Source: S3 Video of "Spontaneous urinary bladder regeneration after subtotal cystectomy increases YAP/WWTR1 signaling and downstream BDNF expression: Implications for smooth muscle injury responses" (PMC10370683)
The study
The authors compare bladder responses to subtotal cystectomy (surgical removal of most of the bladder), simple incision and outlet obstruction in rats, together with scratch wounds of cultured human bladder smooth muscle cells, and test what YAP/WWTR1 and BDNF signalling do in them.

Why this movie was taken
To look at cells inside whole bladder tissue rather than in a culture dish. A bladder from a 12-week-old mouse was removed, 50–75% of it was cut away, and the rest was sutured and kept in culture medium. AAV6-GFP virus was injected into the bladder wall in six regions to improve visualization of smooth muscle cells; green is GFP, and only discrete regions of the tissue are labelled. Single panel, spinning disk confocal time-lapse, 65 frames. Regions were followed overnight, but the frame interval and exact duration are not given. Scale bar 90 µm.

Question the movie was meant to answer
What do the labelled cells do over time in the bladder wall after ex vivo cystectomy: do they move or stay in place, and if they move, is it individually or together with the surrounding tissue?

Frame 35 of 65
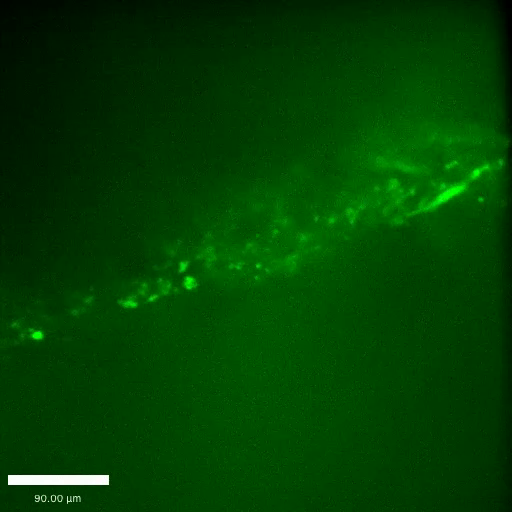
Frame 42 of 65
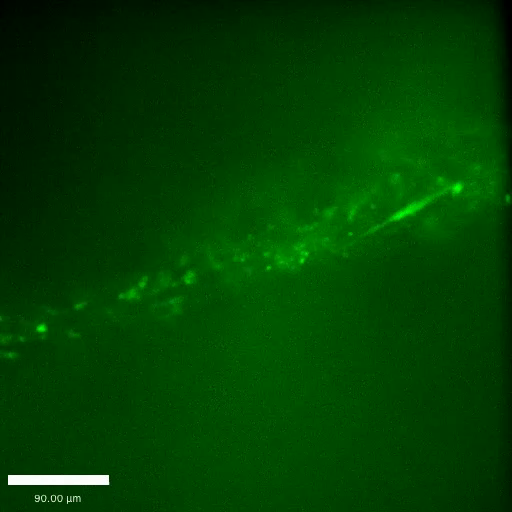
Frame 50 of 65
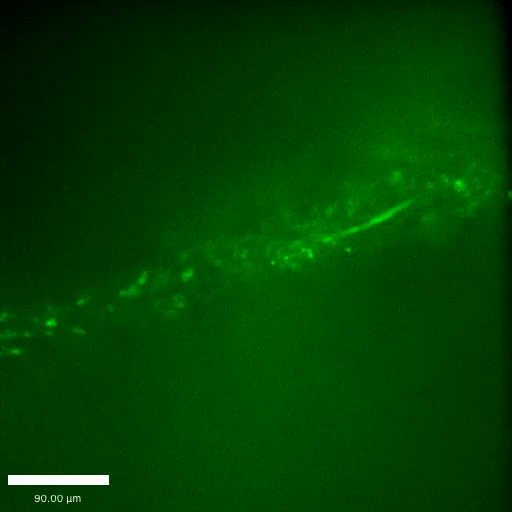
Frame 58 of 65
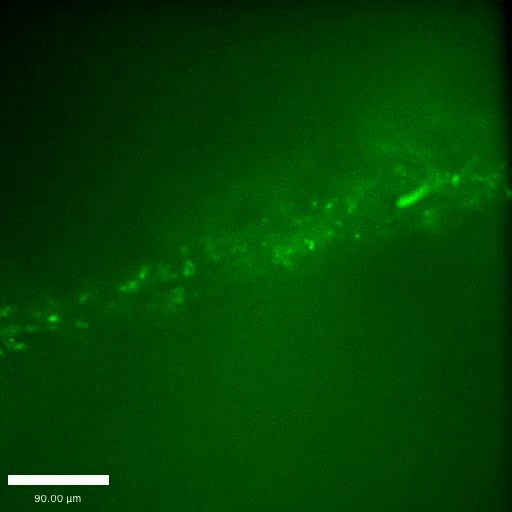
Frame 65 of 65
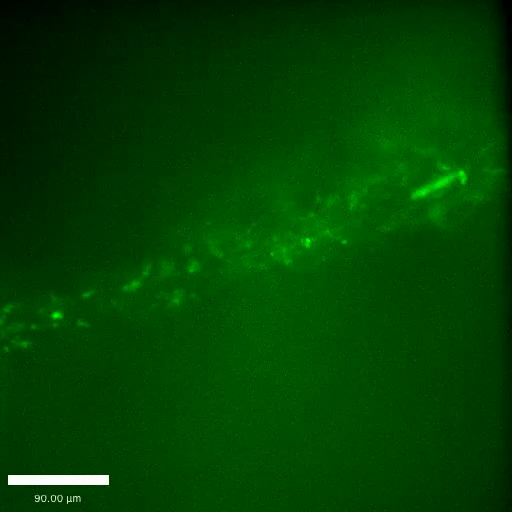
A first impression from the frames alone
The spindle's tail snaps back and leaves a blunt, thick club joined to an upper anchor point. Seen: around frame 52 the lower tail tapers into the mid-band spots. Between frames 55 and 57 the bright lower end withdraws about 25 µm. By 57-58 the taper has become a well-defined blunt end, the body is thicker, and the link to the upper spot brightens again. The blunt end lasts to frame 65, while the upper spot moves only a few µm. Inference: this looks like a cell anchored at one end that loses adhesion at the other and recoils, as in rear release of a migrating cell or shortening of a muscle cell that has lost its load. The earlier notes favoured tilt through focus. Simple tilt should make a tapered end fade, and a lasting, sharp, rounded end is harder to get that way, though a second cell entering the plane could give it. If real, this is one cell remodelling its attachments inside intact wall, which the culture scratch assays cannot show.

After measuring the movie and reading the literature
A bladder-wall cell turns back along its track
In a cultured, partly removed mouse bladder, one long GFP-labelled cell appears to crawl one way along the tissue band, stretch, then let go of its tail and move back as a shorter, blunter cell while about 40 neighbouring spots stay put.

This is one cell, one event, one movie, and the deciding tests (z-stack, muscle marker, inhibitor, known interval) cannot be run. Integrated GFP, the test the first reader proposed, falls 17-33%, so pure shortening in the plane is not shown.

The event itself is in the pixels. After registration on neighbouring tissue, the spindle keeps a tapered lower end to frame 56; that end then clears 29 µm in two frames. The vacated stretch drops from 97 to 10 grey levels and stays dark to frame 65. Length falls from 74-89 to 45-48 µm and the core widens from 6.1 to 7.1-7.6 µm. Meanwhile 38 of 38 followed spots move 3.4 µm or less and the spindle-free tissue correlates as well as at other steps. Drift or a global focus jump does not explain it, though such a jump occurs at frames 39-40.

The interpretation needs changing. The upper spot is not a lasting anchor: the upper end leaves it at frames 43-46 and lies tens of µm away to frame 54. The kymograph shows the whole bright body moving down the band, by about 25-30 µm after frame 40 and perhaps 60-70 µm if the focus jump is bridged, and then returning. On-axis signal towards the upper spot rises from frames 54-56 while flanking strips stay flat; the tail clears at 57. I read this as a crawling cell that reverses: new front, then rear withdrawal (about 68%). Adhesion loss and contraction are inferred.

Partial exit from the plane is the main rival (about 20%). GFP loss correlates with length (+0.75), and structures appear or sharpen in place in S2 and S5. Against it, the end became blunt and wide and the intensity peak moved over 20 µm. Some neighbours are not perfectly still over longer times: 1 of 30 moved 11 µm over frames 46-65 and a small spot nearby drifts about 13 µm and returns.

It repeats in 0 of 3 other movies: 31 elongated tracks in S2, S4 and S5 gave no credible travelling, tail-releasing cell.

The paper mentions discrete movement of 'myocyte like' cells and plots nothing from these movies (figures). Rounded, fast-retracting rears in fibrillar matrix are established (PMC6863396); smooth muscle cells become motile in culture (PMC5088226). What remains is a new setting for known behaviour, in a cell of unproved type.

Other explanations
1. Local tilt or drift of the cell through the optical section (about 20%). For: GFP falls 17-33% and correlates with length; single plane; real focus jump at f39-40; filaments appear or sharpen in place in S2 and S5. Against: 38 of 38 neighbours hold position and mid-band correlation is unchanged at 56-58; the end becomes blunt and wider; the intensity peak itself moves over 20 µm. Test that would decide: z-stack, unavailable.
2. A second labelled cell enters as the first leaves (about 8%). For: the main change is within one to two frames of unknown interval. Against: peak and lower edge pass intermediate values (82, 97, 104; 65, 85, 94), same axis; two bodies never seen together.
3. Passive recoil or contraction of a muscle cell held at a fixed upper anchor, the reader's picture (about 4%). For: shorter, thicker, joined to the upper spot at the end. Against: the upper end was free in f46-54 and the body had first moved the other way.
4. Bulk tissue motion or registration error (under 1%). 0 of 38 spots moved more than 3.4 µm while the tail edge moved 29 µm.

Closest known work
Nearest, PMC6863396 (passages opened): cells in 3D fibrillar matrix have a rounded, rapidly retracting rear driven by caveolae and RhoA-ROCK1/PKN2. Same: rounded rear moving fast along a track. Differs: cultured cancer cells in cell-derived matrix, mechanism tested. Left as new here: only the setting (cultured injured bladder wall) and that the retraction goes with a reversal, in 1 cell.
PMC5088226 (passages opened): differentiated colon and portal-vein smooth muscle cells round up, spread and become motile in a dish (about 0.4-0.5 µm/min). Differs: isolated cells, days.
PMC6594931 (passages opened): endothelial U-turns along aortic explant sprouts. Differs: endothelium, sprouts.
PMC10213017 (passages opened): injured skin explants, adipocyte-lineage cells with back-and-forth round-to-elongated change during movement. Differs: tissue and lineage-traced type.
PMC7648088 (not opened, abstract only): collective fascia fibroblast swarming in explants and wounds.
Seven literature searches were made; none returned live tail release or reversal of a single cell in bladder wall. Only openly licensed titles and abstracts were searched.

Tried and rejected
Global focus jump at 56-57: rejected, spindle-free mid-band correlation 0.94. Tissue drift: rejected, 0 of 38 spots moved more than 3.4 µm. Off-axis haze as cause of the re-link: rejected, side strips nearly flat over f54-57. Saturation: at most 6 px at f55, 0-1 in f56-58. Permanent upper anchor: rejected by the f46-54 gap. Strict conservation of GFP: failed. Strict proportional loss: also not met. Earlier claim that all landmarks stay within a few µm over the whole period: narrowed, since 1 of 30 moved 11 µm and 3 had excursions above 10 µm over f46-65, and one small spot drifts about 13 µm and returns. First simple segmentation merged or missed parts of the spindle and was replaced by registered axis profiles. S5 candidate track: rejected on viewing. Speed: not computed, interval not given.

